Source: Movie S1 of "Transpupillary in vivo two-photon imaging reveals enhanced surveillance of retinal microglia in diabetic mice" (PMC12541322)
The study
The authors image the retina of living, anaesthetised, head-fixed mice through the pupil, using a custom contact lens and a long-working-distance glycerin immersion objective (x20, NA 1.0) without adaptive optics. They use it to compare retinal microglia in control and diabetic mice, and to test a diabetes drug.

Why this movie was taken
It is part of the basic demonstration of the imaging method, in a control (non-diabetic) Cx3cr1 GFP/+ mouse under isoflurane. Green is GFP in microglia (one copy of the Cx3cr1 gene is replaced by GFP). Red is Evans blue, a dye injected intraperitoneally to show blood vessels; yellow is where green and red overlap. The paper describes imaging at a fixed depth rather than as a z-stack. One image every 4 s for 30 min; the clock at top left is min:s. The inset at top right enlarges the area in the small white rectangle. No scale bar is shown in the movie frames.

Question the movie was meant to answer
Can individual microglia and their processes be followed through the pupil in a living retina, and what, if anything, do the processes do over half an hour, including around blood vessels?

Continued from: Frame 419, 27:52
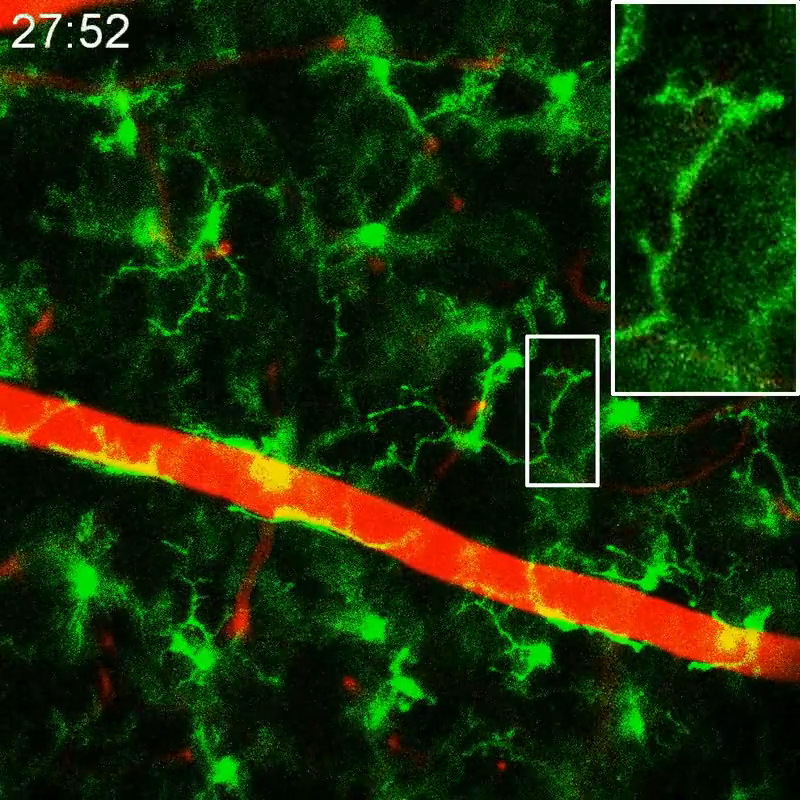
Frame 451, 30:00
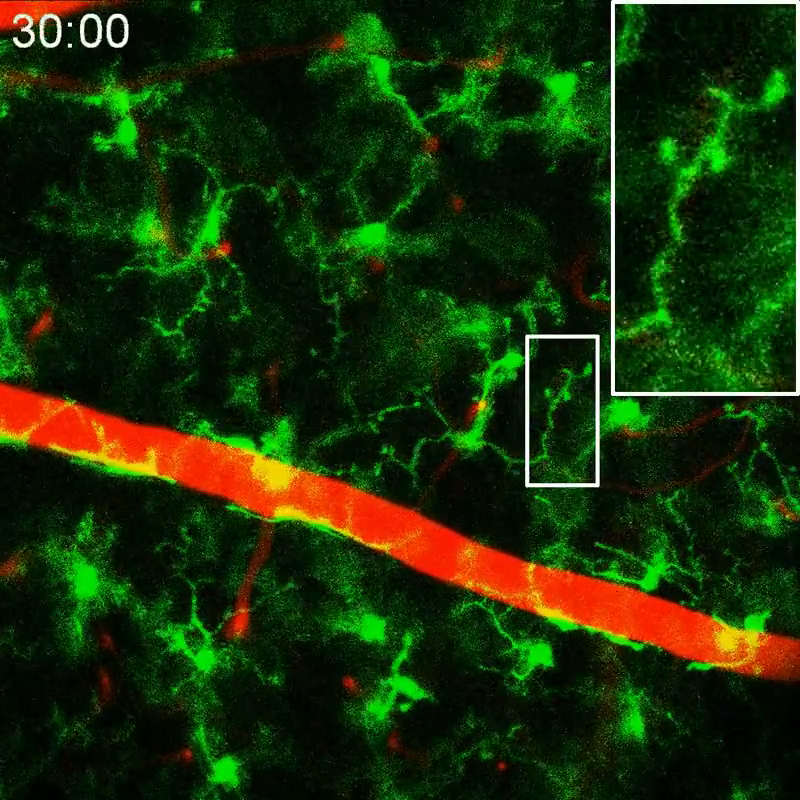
The microglia end the half hour still searching, replacing one of two opposed arms with new probes from the shaft. In the enlarged area, the arm with the irregular end narrows and shortens slowly until 29:16, then is a short spur by about 29:44. The opposite arm gathers into a bulb on a thin, curved stalk. The shaft swells midway from 28:12 to 28:56; one bud shows faintly beside it at 29:20 and a second swells on the other side by 29:40. Local storage of cytoplasm before actin-driven budding would fit, as at earlier bulbs, though focus may contribute. The arched twig's stub has disappeared by 30:00.

Beside the large vessel, a knobbed process from the vessel-wall cell narrows its gap to the elongated neighbour's knobbed branch without visibly joining it. The blunt cell's upper arm hooks, then ends as a slender prong. Across 30 minutes somata hold position and more of the arbors becomes visible, with detected process length up by about 40%; somata brighten unevenly, so a depth or optical change probably contributes to any real growth. Evans blue background rises slightly everywhere, not preferentially around the large vessel, which gives no sign of leakage there. This supports undirected surveillance, under isoflurane and within one plane.

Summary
Retinal microglia patrol by keeping their somata in place while remodelling their processes, so fixed cells sample changing territory. Throughout the half hour, somata beside the large vessel and its branches hold position as their arbors change. In the enlarged area, nearly empty at 00:00, a pioneer process advances by 02:24, stalls, and is a stub by 08:56. A neighbouring branch takes over, extends a dominant arm by 14:04, stalls, forks, and reaches furthest around 22:24. It loses that longest arm by 23:28 but keeps most of its reach with the opposite arm until about 25:00, spreads sideways by 27:52, and by 29:40 bears two shaft buds. Actin assembly probably drives each advance, with cytoplasm collecting in bulbs first, but neither is labelled here. Across the field, detected process length rises by about 40%, but somata brighten unevenly, so growth cannot be separated from a change of depth or optics. Evans blue background rises slightly at all distances from the large vessel, without the excess beside it that a leak would give, and processes share no target. This is consistent with undirected surveillance in a healthy retina under isoflurane, which in mouse cortex lengthens surveying processes compared with the awake state (PMC6513965).

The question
The movie clearly shows that individual microglia and many of their processes can be followed through the pupil. The same somata are recognisable from 00:00 to 30:00, and the enlarged branch can be traced through growth (07:40 to 14:04), forking (21:32) and reshaping (30:00). Processes extend, fork, swell, stall and withdraw within minutes.

Around the large vessel, most GFP-positive processes keep their layout, but some move. A wall-associated cell bridges the vessel face to a process on the opposite wall from about 02:30 to 05:04, then withdraws. The elongated neighbour's arm leaves the vessel margin by 26:44. One focal plane cannot establish contact, identify every cell as microglial, or separate withdrawal from leaving focus. The links that disappeared and returned around 10:36 and 14:24 show that limit.

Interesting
Bulbs often precede forks, as at 11:16 to 12:00. They may be stores of cytoplasm or sites where the tip chooses direction. I am moderately sure of the sequence, less of the cause. Fast z-stacks with an actin reporter and a cytosolic marker could test this.

The blunt cell below the large vessel repeatedly exchanges lobes for prongs (14:04, 15:56, 18:28) without moving its soma. It may be in a different state, or be a ramified cell cut by the focal plane. I am confident of the shape changes, unsure of the state. Volumetric imaging followed by staining for P2RY12 and activation markers would separate these.

Processes along the large vessel keep their layout better than those elsewhere: over ten minutes their GFP footprint overlaps itself by nearly 80%, against about 60 to 65% in the tissue between vessels and less in the enlarged area. Thick, bright cells inflate this figure, and the brief bridge is an exception. Wall adhesion could stabilise them, or some could be the stretched macrophages that line large retinal veins but not arteries in other Cx3cr1-GFP mice (PMC11002095). Identifying the vessel as vein or artery, and staining for macrophage and microglial markers, would test it.

